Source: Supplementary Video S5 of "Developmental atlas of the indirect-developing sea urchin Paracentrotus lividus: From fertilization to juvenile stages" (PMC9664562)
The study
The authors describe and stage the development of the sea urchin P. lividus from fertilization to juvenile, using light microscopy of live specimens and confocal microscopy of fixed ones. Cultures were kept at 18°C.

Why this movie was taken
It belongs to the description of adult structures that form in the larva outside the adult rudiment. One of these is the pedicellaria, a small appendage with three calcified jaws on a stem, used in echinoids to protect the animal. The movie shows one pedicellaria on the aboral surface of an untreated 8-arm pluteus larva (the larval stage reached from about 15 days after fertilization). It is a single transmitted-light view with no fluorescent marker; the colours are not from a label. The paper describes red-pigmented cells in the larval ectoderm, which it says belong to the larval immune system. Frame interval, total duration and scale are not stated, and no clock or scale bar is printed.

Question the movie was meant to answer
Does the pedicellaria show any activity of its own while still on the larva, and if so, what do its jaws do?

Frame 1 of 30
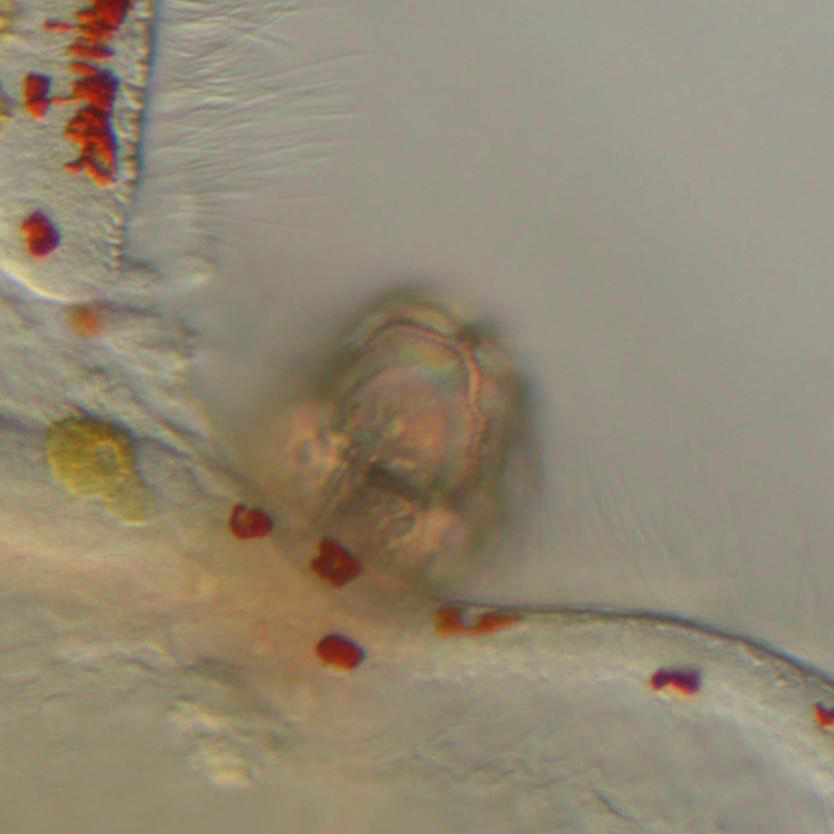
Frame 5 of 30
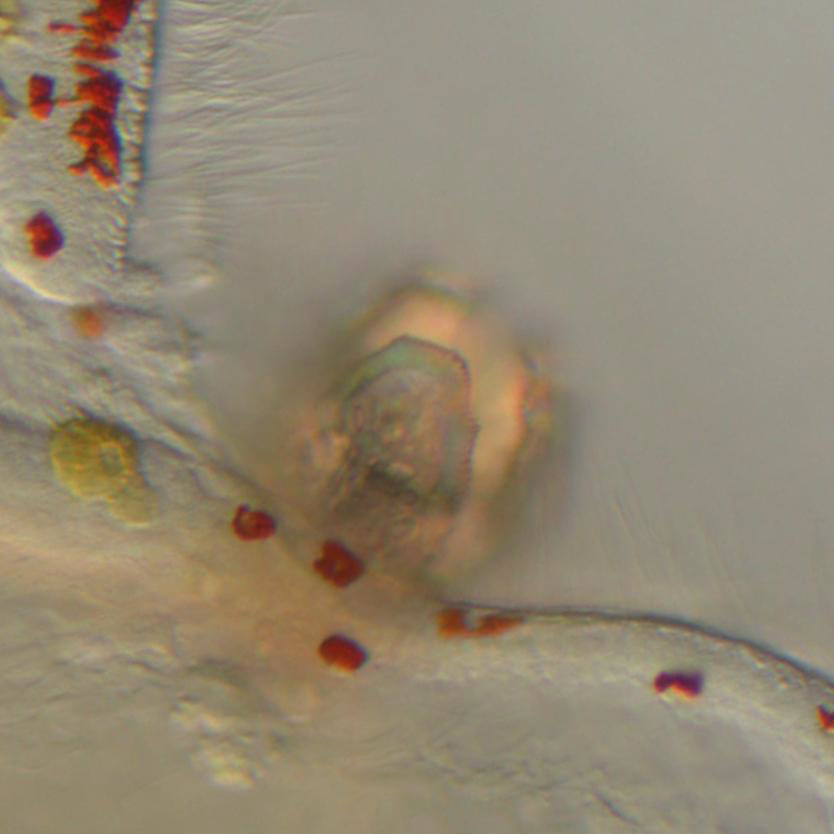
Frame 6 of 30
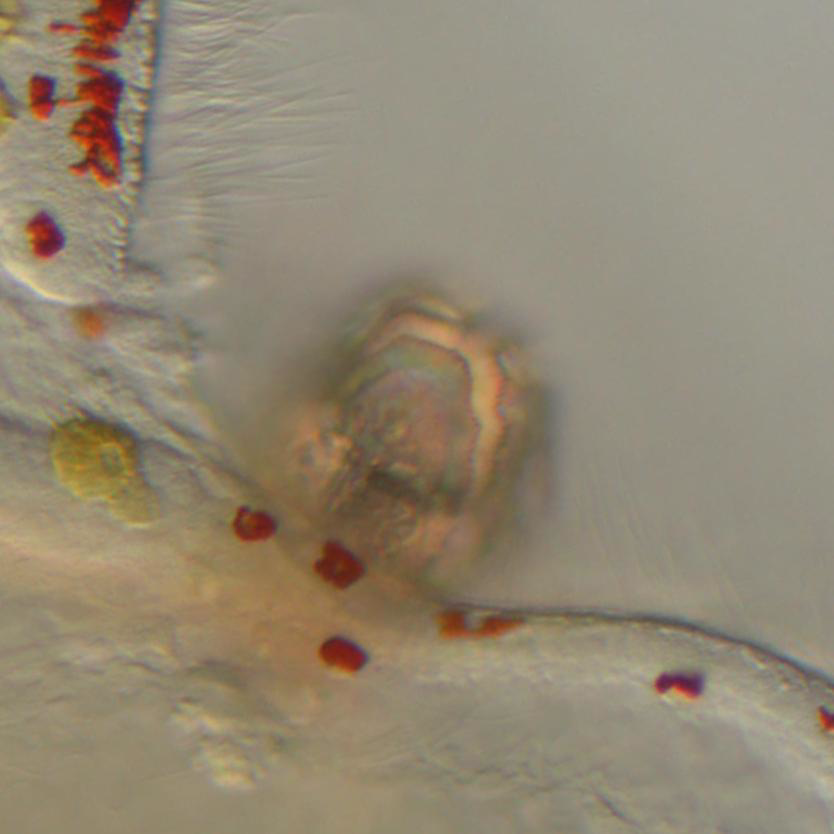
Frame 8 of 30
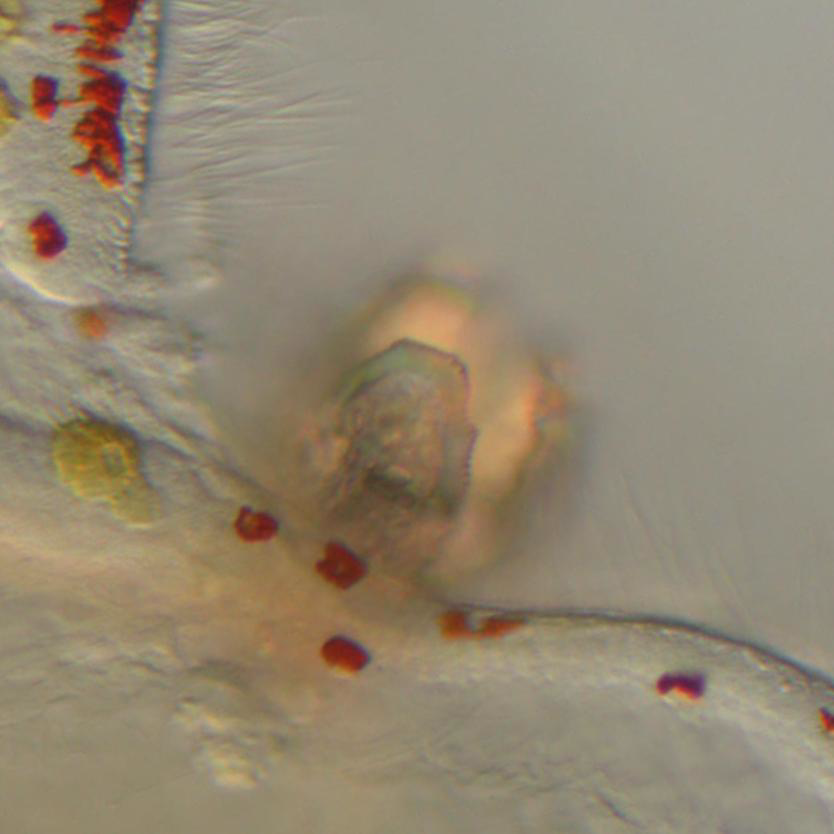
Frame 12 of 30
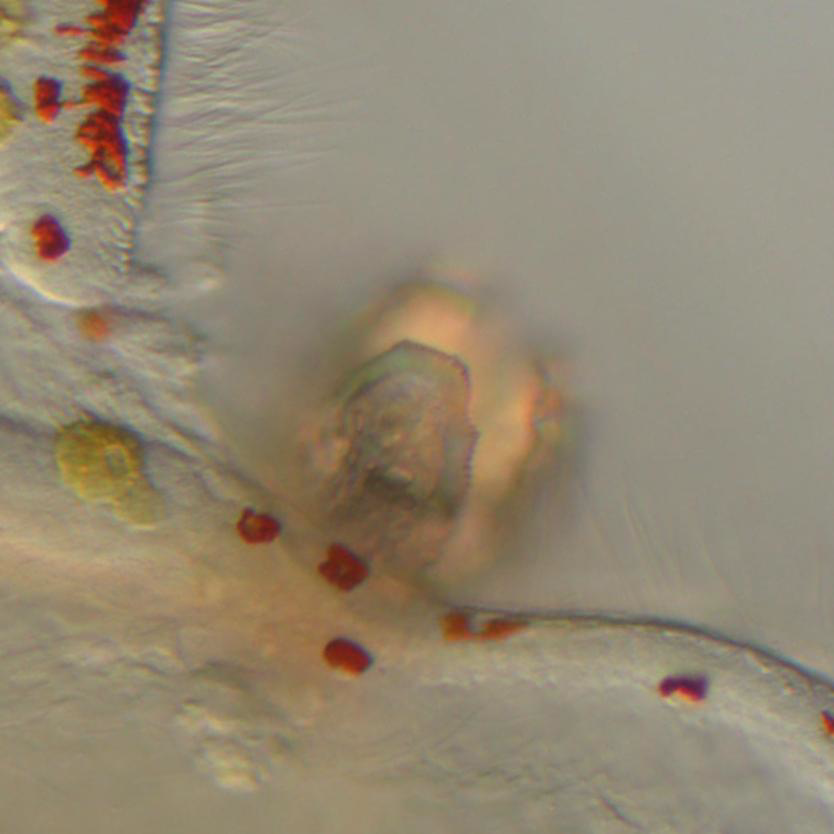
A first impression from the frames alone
Two closing strokes are aborted and reversed before the jaws meet. Seen: after opening at frames 4-5 the jaws close to a slit at 6 and reopen by 8; in the gape they dip inward at 11 and mostly recover at 12. The second reversal is clearly smaller. Nothing is seen touching the head. Inference: this may be spontaneous motor bursting, antagonist competition, or a damped sequence settling into a gape. Because several changes span one frame, an undersampled faster twitching is also possible.

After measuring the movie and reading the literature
Tiny larval jaws twitch while opening
In one filmed bout, the three-jawed pincer on one sea urchin larva twice swings partly shut and reopens, once strongly and once weakly; the motion is real, but the movie cannot show its cause or whether a closing stroke was called off.

The cause cannot be tested with this material, so I say that first. The movie is one bout in one pedicellaria on one larva, with no stated frame interval. Whether the twitching is spontaneous, whether muscles or nerves drive it, and whether closing strokes were truly aborted all need recordings that are not available.

What is seen: both claimed reversals are real (2 of 2). I fixed the view on three nearby pigment cells and measured the bright gap. It opens to 5364 px at frame 5, falls to 1888 at frame 6 and reopens to 7365 by frame 8. It reaches 7725 at frame 10, dips to 5425 at frame 11 and returns to 6868 at frame 12. The losses are 65% and 30%, against noise of about 52 px. The right and top slits agree. The arm pigment cell drifts steadily rightwards, frames are not duplicated, neighbouring sharpness is unchanged, and the dip poses recur later. Drift, refocus and splicing are therefore unlikely.

What is not shown: at the sampled instants the jaws are not shut, but each dip is one frame, so full closure between frames is possible. 'Damped' rests on two dips, and the jaws open wider after the first. After frame 12 they close slowly, then quickly at frames 28-30.

The best explanation is ordinary muscle twitching, an inference from the adductors and abductors shown in Fig. 14J. Some measurements speak against an isolated event. Cilia on the nearby arm move more than usual in frames 3-7, their box shifts sideways by over 1 px between frames 6 and 8, and the arm turns slightly faster. The epithelium moves about 0.75 px at both closings and 0.12 px at the opening, which could be recoil or a shared jolt. Cilia change little around frame 11, head blur may leak into that box, and other frames show similar epithelial jitter, so these are hints. Nothing touches the head in view, but the larva lies under a cover slip, and larvae of this stage were sometimes immobilised with paraformaldehyde.

The authors report opening and closing, the nearest known result; only the partial reversals and time course are left as new. In adults, a review describes muscle-driven jaws that answer chemical and touch stimuli. The classic behavioural papers were not readable here. No other opened movie gives a usable view of jaws. This is a real but small detail of known behaviour.

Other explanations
(1) Twitching provoked by mounting, flow or irritation, about 0.45 (overlaps the best explanation). For: cover slip mounting and, at 4- to 8-arm stages, a drop of 8% PFA when needed (use on this larva not stated). Arm cilia residual motion is 1.32-1.57 in frame pairs 3-4 to 6-7 against 1.17 (SD 0.05), and the cilia box shifts 1.16 and 1.26 px in x at pairs 6-7 and 7-8 against mostly 0.04-0.66; the arm turns slightly faster then. The epithelium moves 0.76 and 0.74 px in y at the two closings (5-6, 10-11) and 0.12 px at the opening 4-5; this may be recoil or a shared jolt, and other frames reach similar values. Against: nothing is seen touching the head; cilia change little around frame 11 (1.25); head blur may leak into the cilia box. (2) Faster oscillation undersampled, about 0.3. For: each dip is one frame. Against: opening in part, slow closure and final closure span several frames. (3) Passive elastic ringing, about 0.05: the gap grows after the first dip, and a structure this small in water should be overdamped (inference). (4) Drift, refocus or frame-order artefact, under 0.03. (5) Whole-head tilt, about 0.05: right and top slits change together while the near jaw's edge shifts little.

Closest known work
Nearest: PMC9664562 (opened), same movie; reports opening and closing. What is left as new is only the two partial reversals and the gap time course, in one bout. PMC12193733 (opened, passages): review of adult venomous urchins; muscles open and close globiferous pedicellariae, pincer action depends on chemical and tactile stimulation of sensory-hillock cilia, and detached ones keep working with limited reflex control; differs in adult stage and no jaw time course. PMC10381433 (opened, passages): adult P. lividus, pooled movement of spines, pedicellariae and tube feet after chemical stimuli. PMC4055376 (opened, passages): pedicellariae form before settlement in a widely divergent assemblage of species, citing Burke 1980; no kinematics. PMC3465900 (opened, passages): presence by species. PMC13419447 and PMC5108941 (no match): nothing relevant found. Not readable here: Campbell 1983, Coppard 2012, Peters and Campbell 1987, Burke 1980, so earlier description cannot be excluded.

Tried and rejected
Frame-order, splice, duplicate and drift tests negative. Refocus negative. Blend test: a mixture of frames 4 and 5 fits frame 6 with r 0.98, the same as single later frames 24-27, so a blend is not needed but is not excluded by this test alone. Body step size does not correlate with gap change (r 0.09), a coarse test that would miss the sub-pixel jitter in a check. First pigment tracking used wrong start positions and was discarded; whole-tissue registration locked partly to a fixed pattern and was discarded. Flow could not be measured: the open water has no texture. Lag correlation of cilia (0.64 to 0.25 over five frames) does not calibrate time.

